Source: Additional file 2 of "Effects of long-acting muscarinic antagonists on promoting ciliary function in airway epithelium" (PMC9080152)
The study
The authors give inhaled-type bronchodilators that block muscarinic receptors (glycopyrronium or tiotropium) to mice, to pieces of mouse trachea and to cultured human bronchial epithelial cells, and measure ciliary beating and the fluid flow that cilia drive.

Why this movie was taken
It is the drug-treated half of a pair. Wild-type female BALB/c mice received glycopyrronium (25 µL of 300 µM) intranasally once daily for 7 days; the trachea was removed on day 8 and opened. Additional file 1 is the control given PBS alone. The trachea lies luminal face down in medium with 0.5% methylcellulose and 0.2 µm red fluorescent polystyrene beads, shown in grey, which report fluid movement; the cilia themselves are not labelled. Single panel, inverted fluorescence microscope, 20x objective, room temperature. Printed scale bar 70.0 µm; a grey intensity bar is at the right edge. The frame interval is not stated and no clock is printed.

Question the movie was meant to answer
How do beads move over the tracheal surface after 7 days of glycopyrronium, in what direction and how fast, for comparison with the PBS control?

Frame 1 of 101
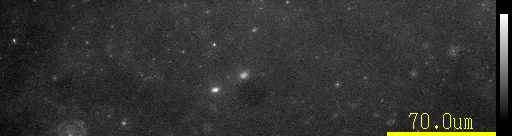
The mouse tracheal epithelium moves fluid with multiciliated cells, each carrying a few hundred motile cilia, set among secretory cells. In living airways dynein motors bend each cilium through a fast effective stroke and a slower recovery stroke. Planar polarity aligns the strokes across cells, and neighbouring cilia beat in metachronal waves, so the sheet drives fluid and mucus toward the larynx. Acetylcholine from nerves and from the epithelium itself acts on this system through muscarinic receptors: M3 enhances cilia-driven transport, M2 suppresses it [PMC12649418], and M3 also promotes gland secretion. Glycopyrronium blocks both, so a week of dosing could weaken transport if the cilia depend on M3 tone, spare it if their basal beat runs without it, or even raise it if M2 restraint is lifted. Methylcellulose makes the medium more viscous, so the cilia work against a load somewhat closer to mucus.

The opened trachea now has a sparse scatter of beads in the fluid beneath its luminal face. Sharp points, blurred spots and faint rings place them at several depths, probably at different distances from the cilia tips. The few brightest, larger spots are probably clumps of beads. The cilia are unlabelled and a single frame holds no displacement, so beating, flow direction and speed cannot yet be judged.

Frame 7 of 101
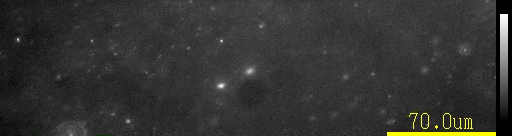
The treated epithelium now has fluid moving along its surface in one shared direction, most simply explained by cilia still beating with aligned strokes after a week of glycopyrronium. The two bright clumps advance about 4.7 µm over six frame intervals and the sharp bead beside them about 5.3 µm, in small, even steps with no reversal, so this is net flow rather than Brownian jitter.

Speed varies across the tissue. Upstream beads cover about 3 µm, most downstream ones 5 to 6 µm and a large ringed one near the downstream edge about 7 µm, probably because ciliated cell density, beat strength or bead height above the cilia differs. One downstream bead also blurs as it travels, suggesting that it is leaving the focal plane. The large ringed object upstream and a small cluster near the scale bar barely move, which argues against stage drift. They are probably stuck to the tissue: in a closely matching mouse trachea assay the tracked beads lie 0.5 to 2 mm above the dish bottom, too far for glass to share the focus [PMC7590254]. Not everything visible is therefore a free flow tracer.

Bulk convection remains possible, and neither the laryngeal direction nor speed per second can be assigned.

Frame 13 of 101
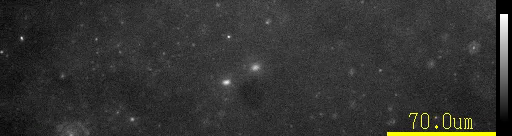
The treated epithelium keeps fluid moving steadily in the same direction: over these six intervals no bead stalls or turns back. This fits continuous, aligned ciliary beating, although bulk convection is still not excluded.

The speed gradient also persists. Beads on the upstream side advance about 2.5 to 3 µm and most of those downstream about 5 to 6 µm, while the ringed object, the small cluster by the scale bar and the round dark patch stay in place. Because water is incompressible, fluid that speeds up along its path must be joined by fluid from the sides or from another depth, probably drawn in by uneven ciliary driving.

The sharp bead travels about 5.4 µm and the nearby clumps only 4 to 4.5 µm, so its lead over them grows, probably because they ride at different heights in sheared flow. The downstream clump becomes rounder and more diffuse, suggesting a change in depth. The clumps' displacements are slightly smaller than before, too little to call slowing.

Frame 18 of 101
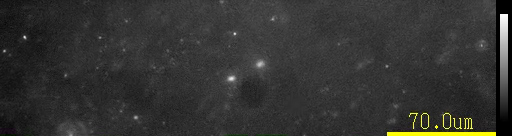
The treated epithelium still carries fluid the same way at an unchanged pace, with no sign of cilia tiring or stalling. The sharp bead advances about 4.3 µm over five intervals and the clumps 3.5 to 4 µm, so per interval they match the previous stretch, and the earlier small decrease was not the start of slowing.

Flow still strengthens along its path: the most upstream beads move about 2 µm, a sharp downstream bead 4.8 µm and the ringed bead near the downstream edge about 5.5 µm, while the large hazy object and the cluster by the scale bar stay put. Depth contributes too, because a defocused downstream bead outruns its sharp neighbour, as expected in sheared fluid, though which lies nearer the cilia is unknown.

The upstream clump heads slightly more sideways than the sharp bead, so their paths converge. This weakly supports fluid being drawn in laterally, but different bead heights could also explain it.

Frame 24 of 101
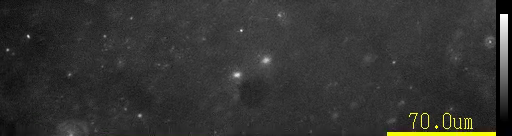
The treated epithelium keeps driving fluid the same way at an unchanged pace, as expected from sustained, coordinated ciliary beating; slow bulk convection would look similar. The sharp bead advances about 4.8 µm over six intervals and the clumps about 4.6 to 5 µm, without a stall.

The two clumps keep their spacing and orientation although they lie about 21 µm apart, so both ride in locally uniform flow. The downstream speed-up persists, from about 2.5 µm upstream to 5 µm or more downstream, but it must be spread gradually across many cells rather than caused by an abrupt boundary between active and inactive patches.

The ringed downstream bead covers only about 5.2 µm, less per interval than before, as it nears the downstream edge. Its ring sharpens a little but keeps its size, so a change in height is not clear. A slower layer at another depth could explain the drop, and so could weaker local ciliary drive near that edge.

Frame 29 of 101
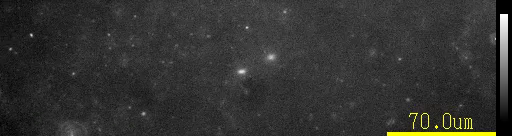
The treated epithelium goes on moving fluid in the same direction without a pause, so its cilia probably keep a steady, coordinated beat. Over five intervals the sharp bead advances about 4.2 µm and the clumps roughly 3.5 to 4 µm, unchanged per interval within error. Upstream beads cover only 2 to 2.8 µm and those downstream about 4 to 6 µm, so the gradient persists. The ringed bead is being carried out of view, so its depth change can no longer be followed.

The flow direction also seems to vary: beads in the middle of the tissue head more sideways than the upstream ones, and some downstream beads straighten again. Local differences in ciliary orientation or fluid drawn in from the side could bend the streamlines, though these angles rest on small displacements.

A faint, defocused particle now drifts across the edge of the dark patch, which stays roughly in place. The patch is therefore probably a fixed feature with moving fluid in front of it, not a particle-free pocket travelling with the flow.

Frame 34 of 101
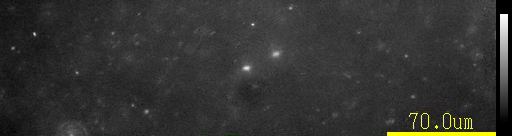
The treated epithelium keeps fluid moving at an unchanged pace, with no sign that ciliary drive is fading. Over five intervals the sharp bead advances about 4.1 µm and each clump about 3.9 µm, in even steps, while the large ringed object and the cluster by the scale bar stay put.

Vertical shear gains support: the faint, defocused particle crossing the dark patch covers roughly 6.5 to 7 µm, clearly outrunning the clump beside it. Because they pass over nearly the same tissue, depth explains this better than different cells below. If the cilia drive the flow, speed should fall away from them, so the faster particle is probably nearer the cilia, but its height is unknown.

Flow direction also still varies across the sheet. The most upstream beads run nearly straight at about 2 µm, whereas a sharp bead near the ringed object moves about as far but much more sideways. Locally different ciliary orientation or lateral inflow could cause this.

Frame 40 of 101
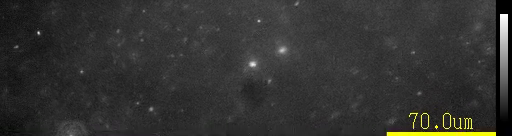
The treated epithelium keeps moving fluid the same way at about the same rate, consistent with cilia holding a steady, coordinated beat after a week of glycopyrronium. Over six intervals the sharp bead and both clumps each advance about 4.5 to 4.7 µm, while the large ringed object and the dark patch stay put. Upstream beads cover roughly 2 to 3.4 µm and beads downstream of the clumps about 4.5 to 5.8 µm, yet several near the downstream edge cover only 3.5 to 4 µm. The flow therefore seems fastest in a middle-to-downstream zone rather than rising all the way, perhaps because ciliary drive weakens again toward that edge or those beads ride at another height.

The case for vertical shear strengthens. The faint particle has crossed the edge of the dark patch and come into better focus, covering about 9.5 µm, about twice the distance of the clump beside it. Its steps look less even than the clump's and its outline changes, so it may be a small aggregate tumbling in sheared fluid, with Brownian jitter on top. Whether this faster layer lies nearer the cilia remains unknown.

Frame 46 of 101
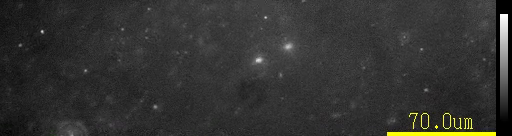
The treated epithelium keeps fluid moving the same way at an unchanged pace, as sustained, aligned ciliary beating would do. Over six intervals the sharp bead and the upstream clump each advance about 5 µm and the other clump about 4.3 µm. Upstream beads cover only 2 to 3 µm and sharp downstream beads about 5 µm, so the gradient holds.

The faster layer now has a second tracer. The elongated particle beyond the dark patch covers about 8 µm again, and a separate faint bead farther from the clumps travels roughly 7.5 µm in nearly the same direction. One particle's oddity therefore cannot explain the speed; vertical shear remains the best explanation, though which layer lies nearer the cilia is still unknown. The elongated particle's steps are more even now, which weakens the earlier suggestion of jitter.

The dark patch stays in place but loses contrast, perhaps because defocused beads drift across it or its depth changes, so its identity as a fixed tissue feature is less certain.

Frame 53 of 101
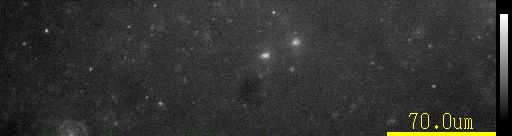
The treated epithelium keeps moving fluid the same way at an unchanged pace, consistent with cilia still beating in coordination, though convection remains possible. Over seven intervals the sharp bead advances about 6 µm and the two clumps roughly 5 to 5.5 µm. Upstream beads cover only about 3 µm, so the gradient along the tissue persists.

Vertical shear now shows downstream too: a defocused, ringed bead travels about 9 µm while its sharp neighbour covers 6 µm over nearly the same cells. The particle beyond the dark patch again moves evenly, about 8.5 µm, but now looks compact, which weakens the earlier idea of a tumbling aggregate. Because it is fairly well focused yet outruns the clumps, sharpness alone is a poor guide to depth; a steep velocity gradient may lie within the depth of focus.

The dark patch stays put and regains contrast, so its earlier fading was temporary and a fixed feature again seems likelier.

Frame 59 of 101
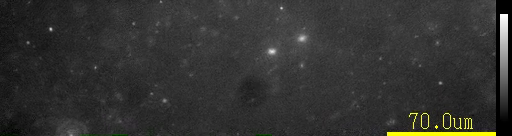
The treated epithelium keeps moving fluid steadily in the same direction, consistent with cilia sustaining an aligned beat. Over six intervals the sharp bead advances about 5.9 µm and each clump about 5 µm, at most slightly more per interval than before and too little to call acceleration. Upstream beads cover about 2.3 to 3.4 µm, sharp downstream beads about 5 to 6 µm, so the gradient holds.

Vertical shear gains its clearest support downstream, where the ringed bead travels about 10 µm while a sharp neighbour covers about 5.6 µm. The ringed bead speeds up per interval as it grows more diffuse, so it is probably moving deeper into a faster layer, on whichever side of focus that lies. The compact particle beside the clumps covers only about 6.5 µm, narrowing its lead, perhaps through a small change in height.

The dark patch broadens and its centre seems to shift slightly, so a strictly fixed tissue feature is less certain; changing focus or a slowly moving obstruction could explain this.

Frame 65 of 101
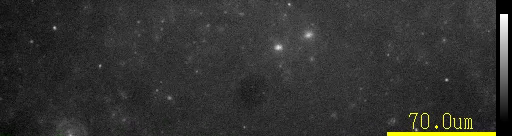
The treated epithelium keeps moving fluid the same way at a steady pace, consistent with an undiminished ciliary beat, though convection is still not excluded. Over six intervals the sharp bead advances about 5.4 µm and the clumps about 4.3 to 4.8 µm. The slightly larger steps before were therefore not the start of acceleration. Upstream beads cover about 2.2 to 3.4 µm, sharp downstream beads about 4.6 to 5.6 µm, so the gradient holds.

The particle beside the clumps covers about 7.5 to 8 µm, regaining its lead, while its focus fluctuates; small height changes in sheared fluid could explain both. A second faint bead below the upstream clump sharpens and also outruns it, by roughly 1.4-fold, adding to the evidence for vertical shear.

A bead entering from the side near the dark patch moves at a steeper angle than the clumps, weakly supporting lateral inflow. The patch itself remains in place without continued displacement, so its earlier apparent shift was probably not steady drift.

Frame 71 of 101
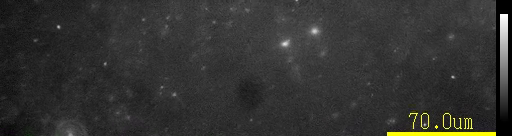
The treated epithelium keeps driving fluid in the same direction without a pause, as a steady, aligned ciliary beat would, though convection could still contribute. The sharp bead again covers about 5.4 µm over six intervals and is now leaving the field, so the two clumps become the best long tracers. They advance about 4.7 to 5.1 µm and still lie about 21 µm apart. Upstream beads cover roughly 2.6 to 3.6 µm and downstream beads mostly 4.4 to 5.4 µm, so the gradient holds.

The upstream clump progressively gains a small projection on its downstream side, about 2.5 to 3 µm from its centre and lengthening along the flow, while its partner becomes rounder. A small bead in a faster layer passing the clump explains the direction and steady growth best, although a rotating aggregate could look similar. Both faint particles near them still outrun them, covering about 7 and 8.5 µm as they blur, consistent with faster fluid at another height.

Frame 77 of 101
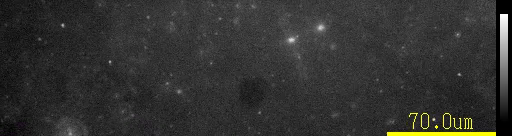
The treated epithelium keeps moving fluid the same way at an unchanged pace, consistent with steady, aligned ciliary beating, though convection is still not excluded. Over six intervals both clumps advance about 4.6 µm. Upstream beads cover about 3.1 to 3.3 µm and sharp downstream beads about 4.7 µm, so the gradient persists, while the dark patch and large ringed object stay essentially in place.

The projection on the upstream clump now separates into a distinct bead just ahead of it. It gains about 2 µm on the clump, so it is a small bead overtaking in a faster layer and not part of the aggregate.

Other faster beads accompany the clumps: about 6.5 µm for the one trailing the upstream clump and 7.5 µm for the hazy one beside its partner, again supporting vertical shear. A faint elongated haze keeps pace below the upstream clump, perhaps a mucus strand or defocused aggregate; nothing here identifies it.

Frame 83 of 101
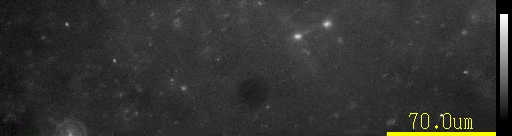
The treated epithelium keeps moving fluid in the same direction at an unchanged pace, as a steady, aligned ciliary beat would, though convection is still not excluded. Over six intervals both clumps advance about 4.6 to 4.8 µm in even steps. Upstream beads cover about 3 to 3.6 µm and sharp downstream beads about 4.3 to 5.7 µm, so the gradient persists. The sharp beads nearest the downstream edge are no faster than the clumps, so the speed-up does not continue to that edge.

The small bead ahead of the upstream clump widens its lead by a further 1 to 1.5 µm while blurring, as expected of a free bead carried by faster fluid at another height. The trailing bead now resolves into two spots about 3 µm apart whose alignment turns. That gap is too wide for touching 0.2 µm beads, so they are probably two separate beads sliding past each other in shear. The haze below still drifts with them but spreads and fades, which weakens the mucus-strand idea and fits defocused beads better.

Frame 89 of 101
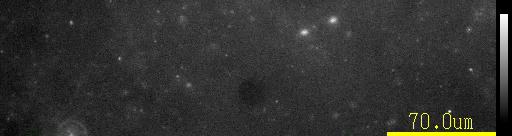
The treated epithelium keeps moving fluid in the same direction without pausing, consistent with a steady, aligned ciliary beat, although convection is still not excluded. Over six intervals the clumps advance about 4.8 to 5.1 µm and upstream beads 3.1 to 3.6 µm. Two sharp beads near the downstream edge cover only about 3.8 µm, while another near the scale bar covers almost 6 µm. The simple downstream speed-up therefore does not reach the edge; bead height or local ciliary drive probably matters more there. Small beads around the dark patch travel 6 to 6.7 µm, again fitting vertical shear.

The bead that overtook the upstream clump sharpens again and widens its lead by about another 1.4 µm, much as before, so it stays in the faster layer. The two spots trailing that clump cover about 6.4 and 5.8 µm, and the gap between them begins to open from about 3 to 3.5 µm, as expected of separate beads at slightly different heights.

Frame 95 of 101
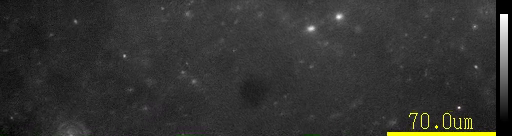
The treated epithelium keeps moving fluid in the same direction and at the same pace, as a steady, aligned ciliary beat would, though convection is still not excluded. Over six intervals the clumps advance about 4.6 to 5 µm and upstream beads 2.7 to 3.6 µm. Near the downstream edge two beads cover only about 4 µm while the bead by the scale bar travels 6.7 µm in even steps, supporting the view that height or local drive matters more there than distance along the tissue.

The two spots trailing the upstream clump draw apart steadily, from about 3.5 to 4.6 µm, because the leading one covers roughly 6.5 µm and its partner about 5 µm. Separate beads at slightly different heights in sheared fluid would drift apart in this way. The bead that overtook that clump dims as it probably leaves focus, but its lead still grows by about 1.3 µm.

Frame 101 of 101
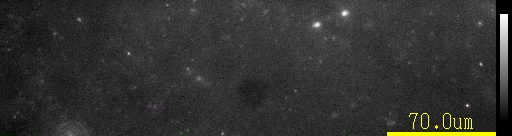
The treated epithelium ends the recording still moving fluid the same way at an unchanged pace, as steady, aligned ciliary beating would do. Over six intervals the clumps advance about 4.3 to 4.8 µm and upstream beads about 2.9 µm. Downstream, two beads cover only 3.4 to 3.9 µm while the one by the scale bar covers 5.7 µm, and small beads beside the dark patch reach about 7.5 µm, so depth or local drive still matters. The two spots trailing the upstream clump now stay about 5 µm apart, so their separation has nearly stopped.

Across the movie the clumps travel roughly 75 to 80 µm without stalling, so a week of glycopyrronium did not abolish directional transport, if cilia rather than convection drive it. Basal beating that needs little muscarinic tone could explain this, but drug remaining on the receptors is not measured here. Only the PBS movie and a known frame interval can show whether transport was slowed, spared or enhanced.

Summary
Tracheal multiciliated cells normally bend their cilia with aligned strokes to push fluid toward the larynx; M3 receptors enhance this transport and M2 receptors suppress it [PMC12649418]. After a week of glycopyrronium, fluid along this epithelium still moves continuously in one shared direction from frame 1 to 101, most simply because the cilia keep beating in coordination. Cilia are unlabelled here, so bulk convection cannot be strictly excluded, but the companion movie of ciliary motility after the same treatment (Additional file 4) does show regular beating.

The two bead clumps travel about 77 and 78 µm without stalling, at about 0.76 µm per interval early (frames 1–24) and 0.78 late (frames 77–101). Speed differs from place to place but hardly in time: about 0.4 to 0.5 µm per interval upstream, rising to about 0.8 to 1.1 around and beyond the dark patch, then falling to about 0.55 to 0.75 near the downstream edge. Once position is allowed for, speed changes by only about 2% over the movie (95% range −9 to +13%). Neighbouring beads in differing focus also move at different speeds, indicating vertical shear. The large ringed object stays put, arguing against stage drift.

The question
Beads move persistently in one direction over the treated trachea. Their paths run about 18° from the field's long axis upstream and 31–33° at the clumps. Most cover 0.38 to 1.07 µm per frame interval, with a median of 0.64; frames 1, 24, 53, 77 and 101 show this best. In the PBS movie (Additional file 1, same scale and frame count) beads head at similar angles, but most cover only 0.21 to 0.46 µm per interval, with a median of 0.29. If both movies use the same frame interval, flow over the treated trachea is about 2.2-fold faster. The paired cilia movies agree in direction: about 22 beats in 301 frames after glycopyrronium against 14 after PBS. This argues against slowing and suggests enhancement, but it is one field per condition with no stated frame interval or anatomical orientation. Speed per second, movement toward the larynx and significance across animals therefore remain unknown.

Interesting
First, blocking muscarinic receptors might be expected to slow cilia, yet the treated examples are faster per frame. Loss of M2 restraint, altered surface liquid or mucus, or an effect outside muscarinic receptors could explain this, as could tissue variation or a different frame interval. I am sure of the per-frame difference, not of its cause. Repeating the comparison at a stated frame rate across several animals, and in M2- or M3-deficient tracheae, would test it.

Second, the speed pattern is fixed in space. One upstream bead rises from about 0.41 to 0.55 µm per interval as it drifts into a faster zone, and two downstream beads fall from over 0.8 to about 0.65 as they approach a slower edge. Uneven ciliated-cell density or beat strength is a likely cause, though tissue height could contribute. Mapping flow, then staining the same area for acetylated tubulin, would test it.

Third, neighbouring beads differ in speed by up to about twofold, probably through steep vertical shear. A bead overtaking the upstream clump gains a steady 0.2 µm per interval over about 20 frames, so beads can hold their layer. I am fairly confident of shear, but not of which layer is nearer the cilia. Flow measured at stepped focal heights would settle it.

Fourth, a dark patch about 18 to 22 µm wide stays within about 4 µm of one place while beads pass. It could be a surface depression, a non-ciliated area, attached mucus or an optical shadow; my confidence is low. Mucin and cilia staining with confocal sectioning could identify it.

